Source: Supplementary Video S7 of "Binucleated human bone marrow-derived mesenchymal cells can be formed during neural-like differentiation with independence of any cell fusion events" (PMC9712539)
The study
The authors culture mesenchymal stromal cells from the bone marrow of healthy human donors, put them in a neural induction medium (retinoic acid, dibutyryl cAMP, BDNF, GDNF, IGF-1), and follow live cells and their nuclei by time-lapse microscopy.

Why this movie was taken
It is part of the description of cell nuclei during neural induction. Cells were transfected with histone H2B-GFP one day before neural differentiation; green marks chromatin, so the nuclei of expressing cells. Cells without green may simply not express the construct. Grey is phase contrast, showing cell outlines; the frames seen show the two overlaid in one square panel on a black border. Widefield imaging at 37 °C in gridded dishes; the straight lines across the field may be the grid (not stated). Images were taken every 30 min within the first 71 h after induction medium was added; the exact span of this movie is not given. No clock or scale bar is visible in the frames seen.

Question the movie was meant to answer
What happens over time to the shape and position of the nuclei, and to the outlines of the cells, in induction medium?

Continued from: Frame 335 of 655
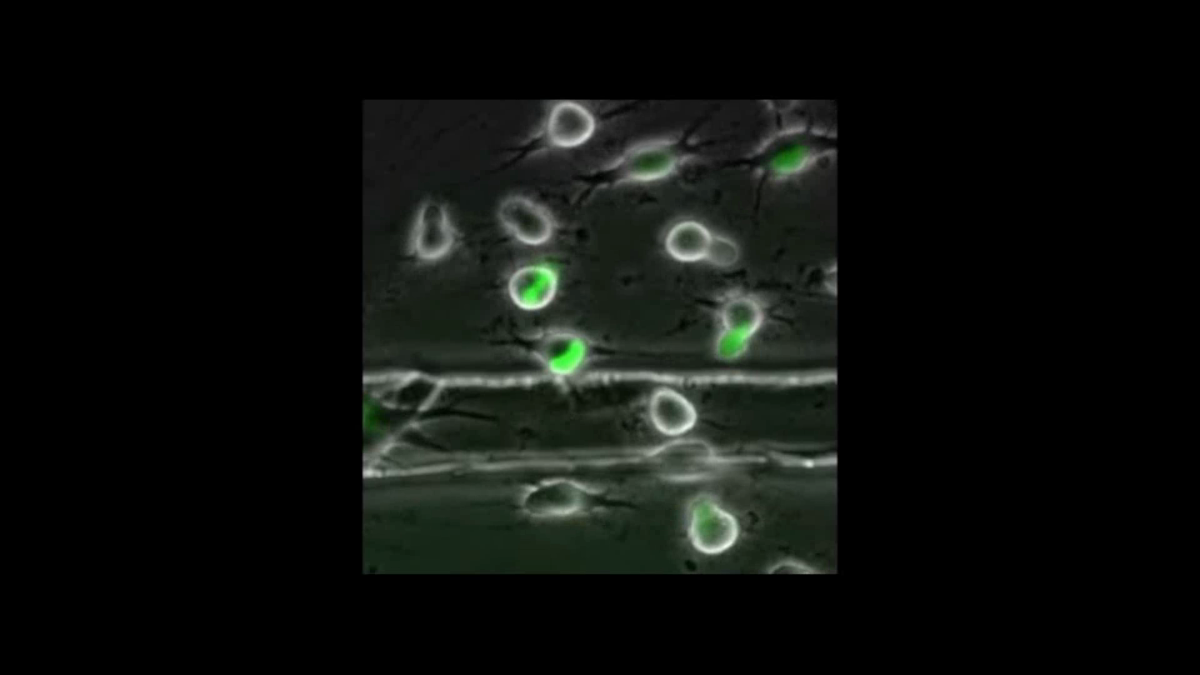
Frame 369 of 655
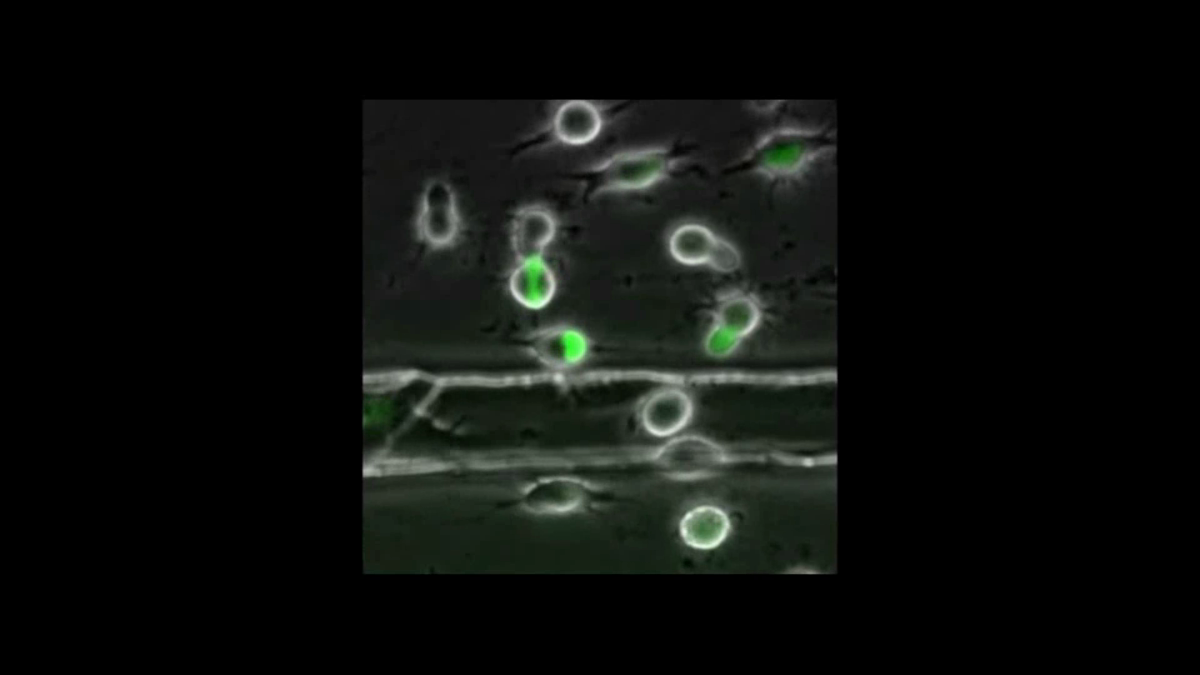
Mobile lobes sweep around cells that stay in place, here bringing two neighbours together over about four image steps (roughly 2 h). The former crescent cell's nucleus first tips flatter, then swings upright, its tip leading the margin outward. The unlabelled cell above moves its own lobe from the far side round to the near side, until the two meet. Its soma barely shifts, so a travelling cortical protrusion fits better than rolling. Whether they adhere or merely touch is unclear. The chromatin, now dumbbell-shaped, is still one mass.

The vesicle cell withdraws its lobe within about one step and becomes a sphere, its nucleus rounding up with it, so that nuclear stretching was elastic or actively reversed. The cell beneath the topmost one shortens, then re-elongates, and its nucleus follows, further linking nuclear shape to axial tension.

The central nucleus turns upright and compacts into a plump, D-shaped body at one end of its soma. Its cup has become shallower, so even this long-lasting deformation is at least partly reversible.

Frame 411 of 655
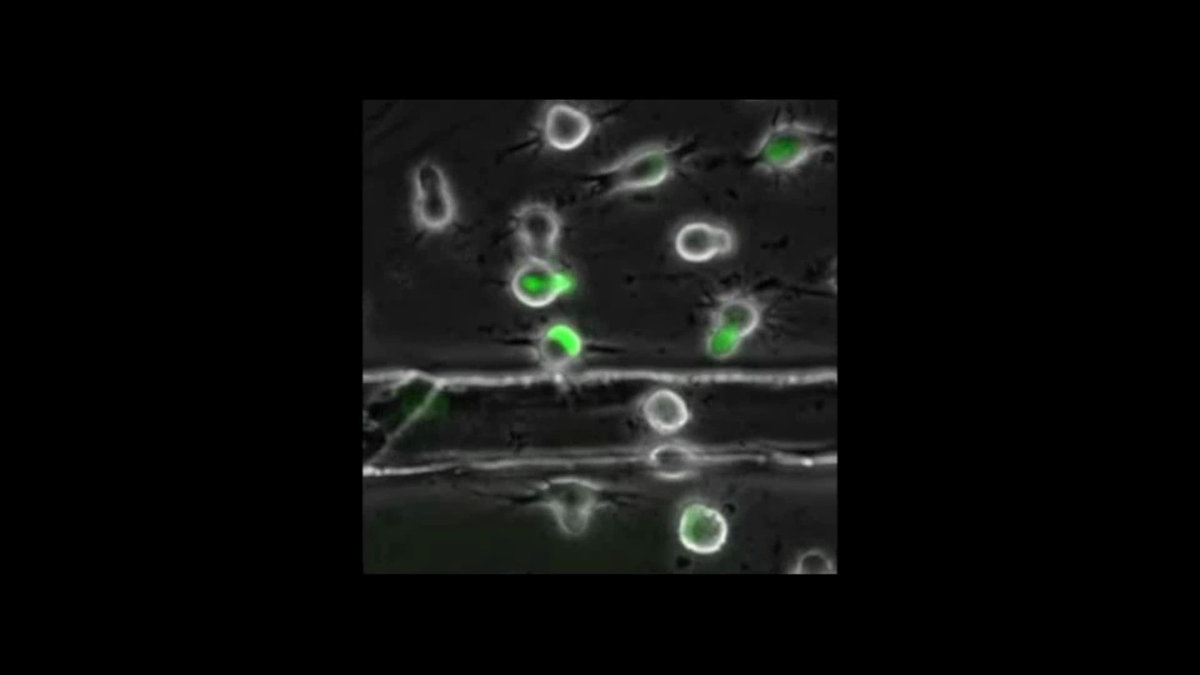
Lobes form, sweep and withdraw over about 2.5 h (five image steps), and one nucleus changes shape with them. The former crescent cell loses its lobe within one step, but the unlabelled neighbour keeps its own lobe pointed at it, reaching to or near its margin throughout, so the two stay in close apposition. Whether they adhere or merely touch is still unclear. The dumbbell nucleus becomes a compact oval, then about 1.5 h later a waisted nucleus reappears in a new lobe, which swings to the side. Either chromatin is squeezed through a constricted cortical neck and recoils, or the lobe pointed briefly toward the lens. It still has not divided.

The central nucleus becomes a deep crescent again, gradually turning around a dark, round region while both processes stay in line. Its cup therefore returns rather than simply recovering; a cytoplasmic body such as the centrosome region may press in, but nothing here identifies it.

The teardrop cell's lobe swings up and partly back without withdrawing, fitting a travelling protrusion. The unlabelled spindle below the grid pushes out a blunt lobe between its retained processes, not yet a neurite.

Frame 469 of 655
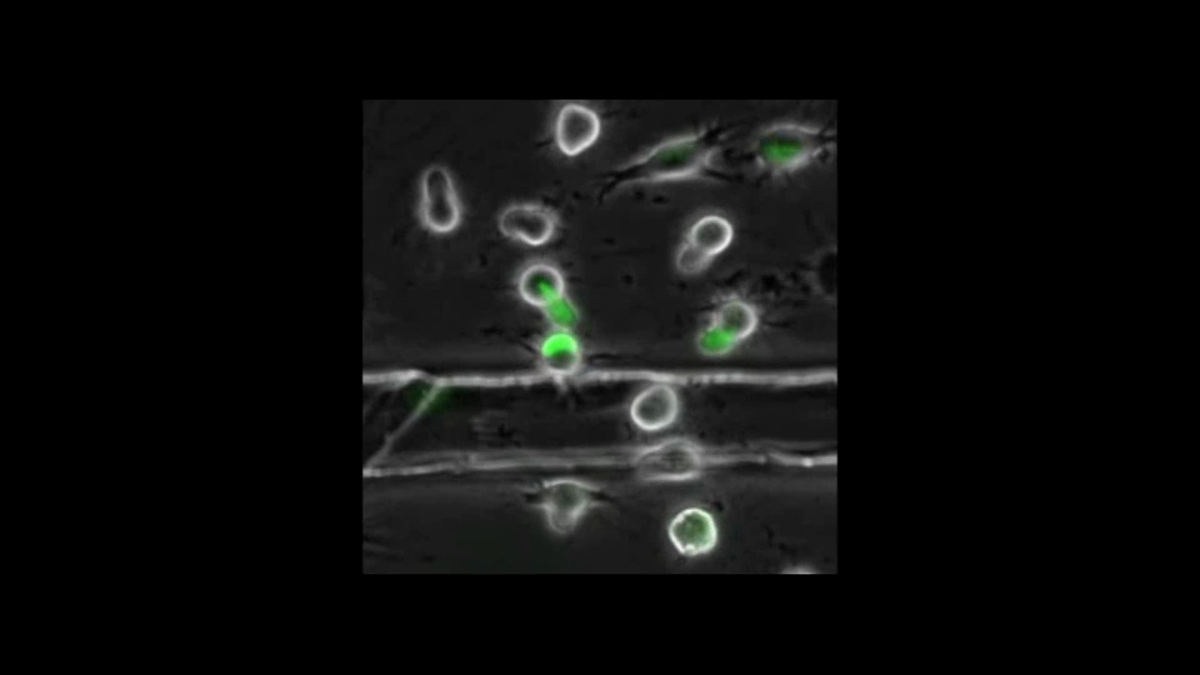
Rounded cells are now carrying persistent lobes around their bodies over seven image steps (about 3.5 h), apparently in a direction each cell sets for itself, though a fast swing between images could hide its true sense. The unlabelled cell above the former crescent cell sweeps its lobe away from that neighbour, opening a gap after some 3 h of apposition, and around the far side, through roughly three-quarters of a turn. The teardrop cell's lobe goes round in the same sense, while the former crescent cell's swings the opposite way, toward the central cell.

The former crescent cell's chromatin also shifts gradually into its lobe, leaving a tapering tail in the soma, still as one mass, so the moving nucleus may itself raise this lobe. In similar induced cells such protrusions contain hardly any actin filaments, have tubulin along the rim, and shift while cell processes stay put [PMC10848534]; that favours nuclear movement over actin-driven protrusion or bodily rotation, without proving it here.

The central nucleus turns and fills out from a deep crescent to a cap, so its indentation is again shallower. By contrast, the labelled cell beneath the topmost one respreads into a branched spindle and its nucleus moves toward mid-body and lengthens, consistent with axial tension. This looks neuron-like, but stromal respreading would look similar.

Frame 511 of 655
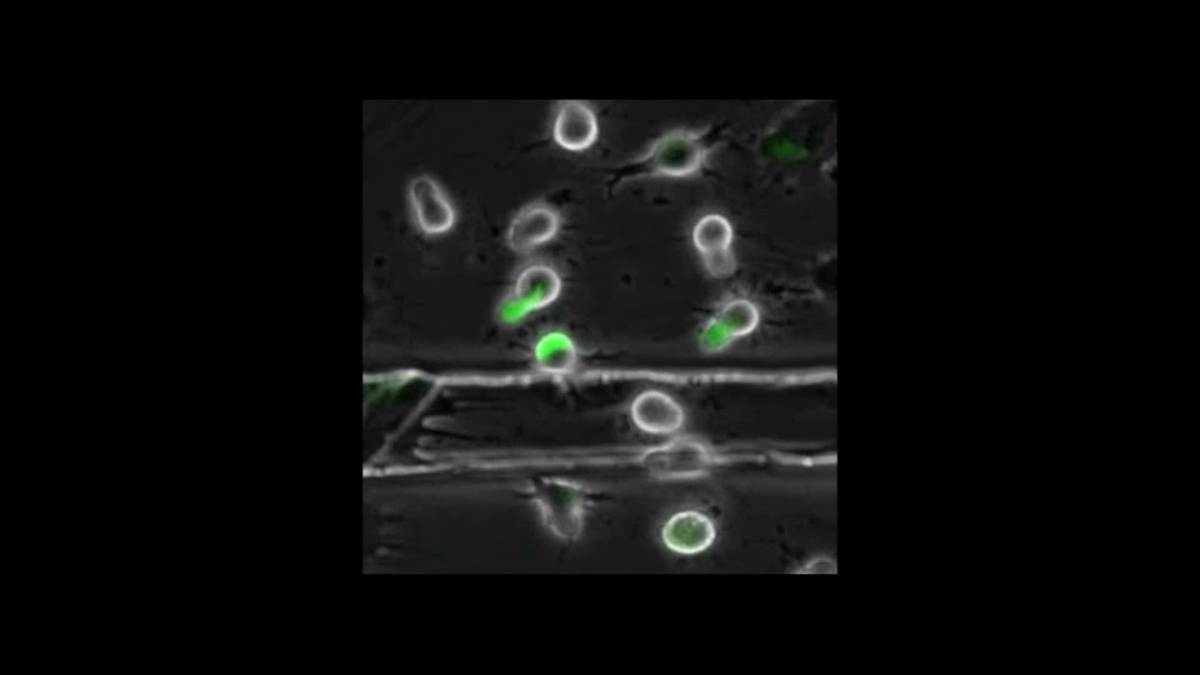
Nuclei and lobes keep moving together in the rounded cells, while one outstretched cell rounds up again as another flattens. The former crescent cell's nucleus leans toward the central cell, shortens into the soma as its lobe blurs, then re-emerges within one step and swings to the other side. This recurring mid-swing compaction makes a lobe tipping toward the lens more likely than chromatin recoiling through a neck. The teardrop cell's lobe goes round in the opposite sense, again suggesting cell-autonomous cortical forces.

The central nucleus stays a flat-edged cap and merely tilts at the end, so its deep cup has not returned.

The branched labelled cell draws its soma into a haloed diamond, its nucleus rounding as axial tension presumably falls, yet its processes remain. Its labelled neighbour does the reverse over about two steps, losing its halo and spreading thin.

The spindle below the grid that I called unlabelled seems to carry weak H2B-GFP at its lobe's base.

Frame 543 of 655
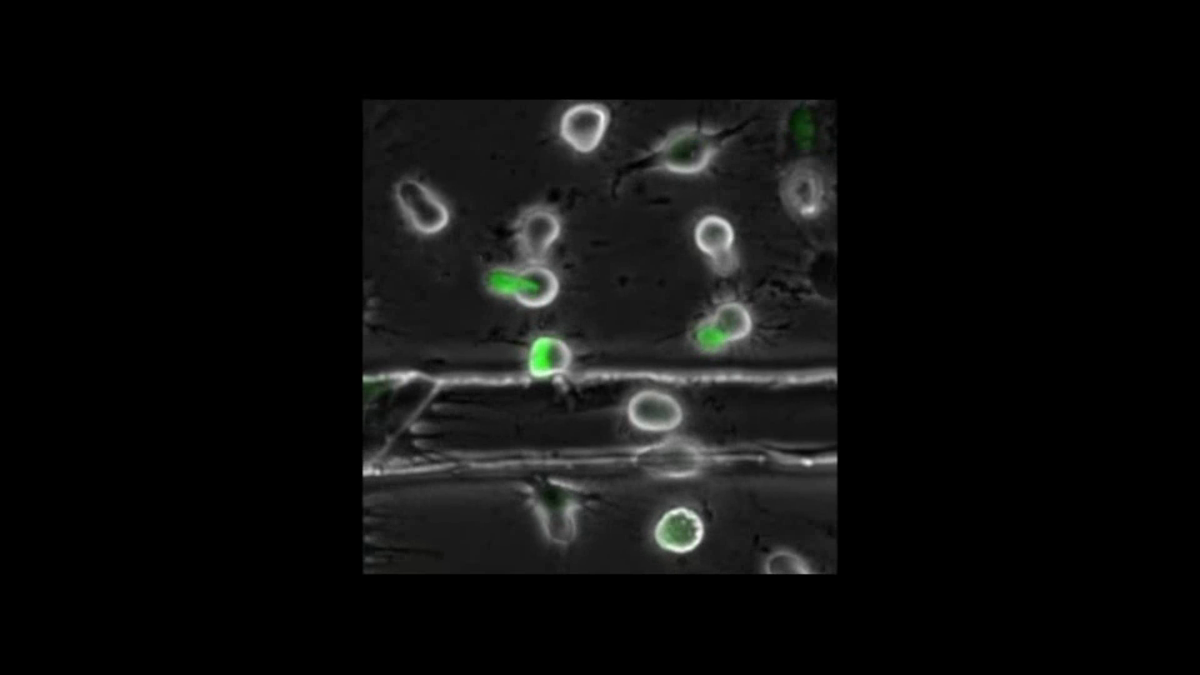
The rounded cells keep turning their nuclei while their somas stay put, over about four image steps (roughly 2 h). The central nucleus rotates within its soma, gradually at first; in the last step it becomes an upright, block-like mass and the adjacent cell margin squares off. Cortex and nucleus are probably pressing on each other. The former crescent cell's lobe carries its nucleus away from the central cell, past horizontal, then slips partly back; the notched nucleus also swings out and returns. Such hesitations fit competing forces.

The unlabelled cell above again points its lobe at the former crescent cell, so contact is repeatable, though not evidently adhesive. The round, weakly labelled cell below the grid grows slightly scalloped again, as it was more strongly about 3 h earlier; these are probably small blebs from contractility or stress.

The thinly spread cell's nucleus becomes an upright oval as a haloed unlabelled body appears beside it in the last step. Without H2B-GFP, that body is unlikely to be a daughter; it probably drifted or crawled in.

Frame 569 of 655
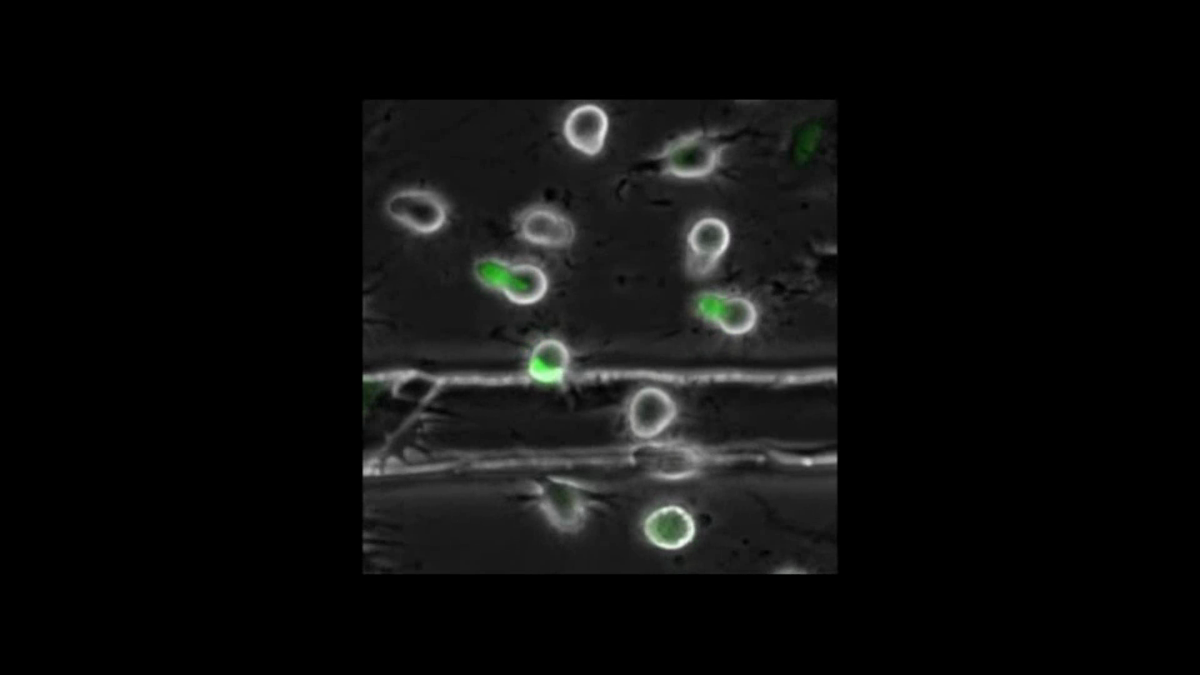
The rounded cells keep swinging their nuclei and lobes, mostly in abrupt moves within single image steps (about 30 min). The central nucleus goes from an upright block to a diagonal half-moon as its cell loses the squared margin, tips partly back, then lies as a cap on the side by the grid line. Cell and nucleus thus rounded together, so the squaring was a brief, reversible deformation. The notched nucleus and its lobe jump from below to above their soma's midline, staying on the same side of the cell; uneven cortical contraction or motors on the nucleus could drive this, and some whole-cell rotation remains possible.

The unlabelled cell above the former crescent cell swings its lobe away in the last step, and a gap opens, so this contact again shows no lasting adhesion. The round, weakly labelled cell smooths its scalloped margin, fitting reversible blebbing rather than progressive breakdown.

The haloed body beside the thinly spread cell is gone after one step, supporting a loosely attached visitor rather than a daughter. The branched cell's longest process thins along its length until its far tip looks detached: these outgrowths remain provisional.

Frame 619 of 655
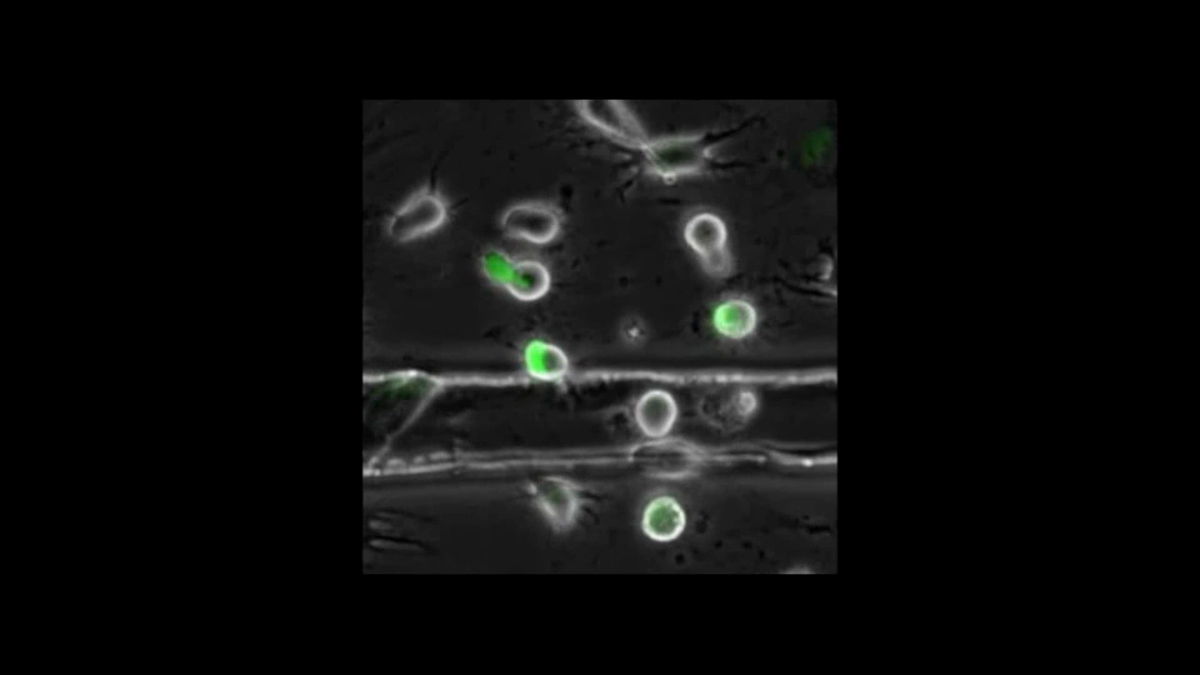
Rounding remains reversible even this late: the topmost unlabelled cell stays a sphere, then within one image step (about 30 min) a thin spindle lies in its place, presumably the same cell respread. One step later its process reaches the branched labelled cell and ends in a small bead there. That tip could be a growth cone or simply a stromal protrusion, and overlap does not prove adhesion. The branched cell had re-elongated beforehand, its nucleus stretching along the same axis, so this contact did not trigger its spreading.

The notched nucleus goes the other way. Its lobe swings below the soma and back up, shortens, then disappears, leaving the chromatin as a compact, brighter cap in a spherical cell. Probably the nucleus was drawn back in, though a lobe tipped toward the lens would look similar.

The central nucleus did not stay by the grid line: it travels to the opposite flank, swings back and ends upright, again bulging the margin. The former crescent cell barely changes, so such movement is intermittent.

A granular, unlabelled body appears between the grid lines in the first step and stays there beside an intact rounded cell. It could be a dying or detached cell that has settled.

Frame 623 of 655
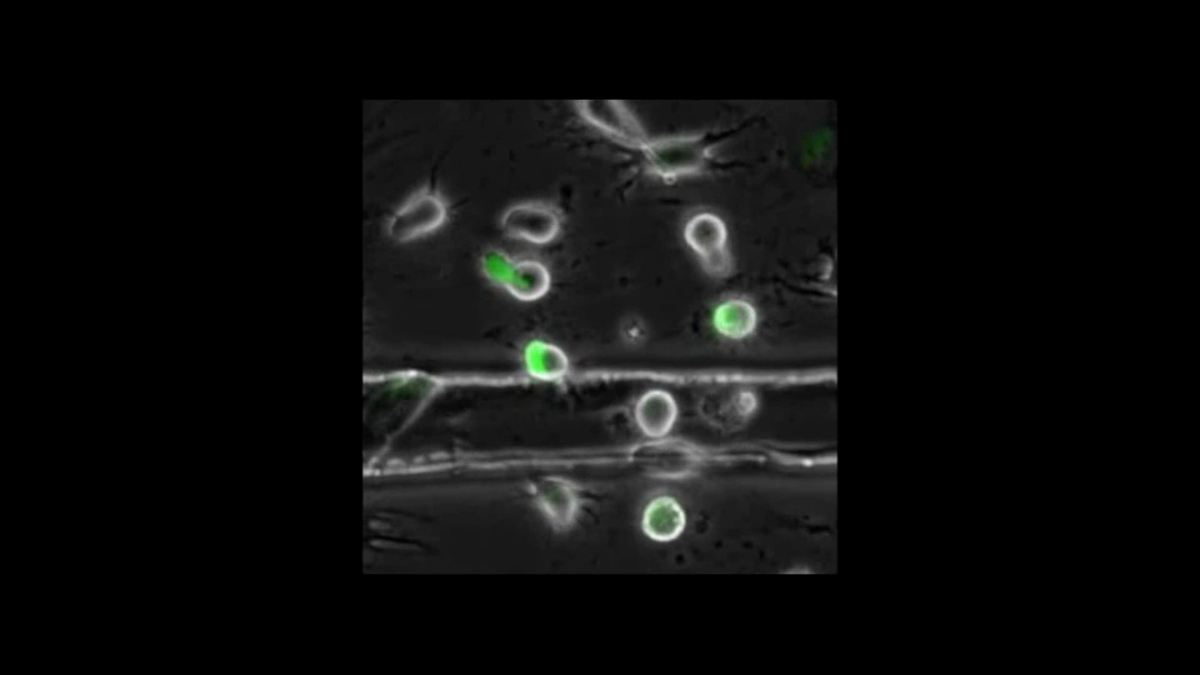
No cell or nucleus visibly changes over this interval. Each recorded image seems to be held for about eight movie frames, so these four frames probably show one time point, and the stillness should not be read as the cells pausing.

The state on view is still mixed. The former crescent cell's chromatin lies mostly in its lobe with a tail in the soma, the central nucleus stands upright against one flank, and the notched nucleus remains a compact cap in its sphere. The branched cell keeps its processes, with the topmost cell's beaded tip still overlying it. Whether that contact lasts, which would favour adhesion over chance overlap, can only be judged from the next image.

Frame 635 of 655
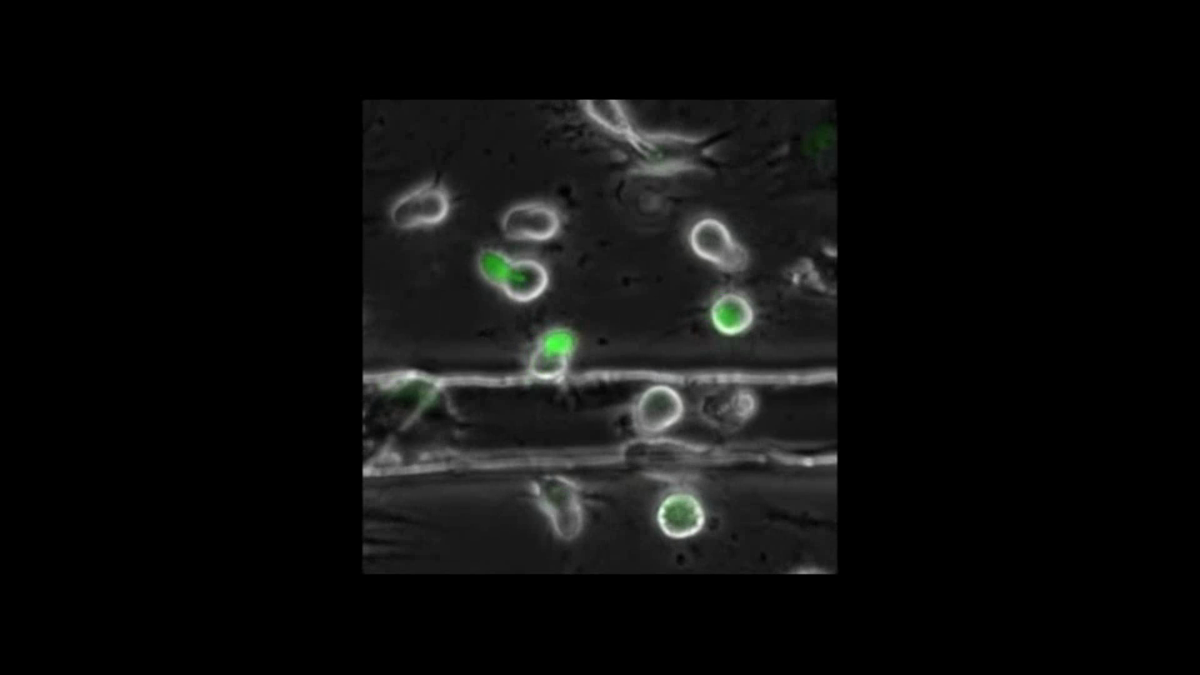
The central nucleus now almost leaves its soma, the strongest displacement this cell has shown. It holds as an upright cap through one image step, then within the next (about 30 min) lies as a compact oval in a lobe on the opposite, upper flank, while the soma stays by the grid line. Cortical contraction probably squeezes it out, or motors pull it, though partial rolling could contribute. The chromatin is still one mass.

A nucleus is not needed to make a lobe: the weakly labelled spindle below the grid pushes out a blunt one in the first step, while its H2B-GFP stays at the base. The notched nucleus shifts from the edge toward the centre of its still-spherical cell.

The topmost cell's process loses its bead in the first step and pulls back to a forked end, still overlapping the branched cell, which flattens. The bead may have been passing debris, which weakens my growth-cone suggestion.

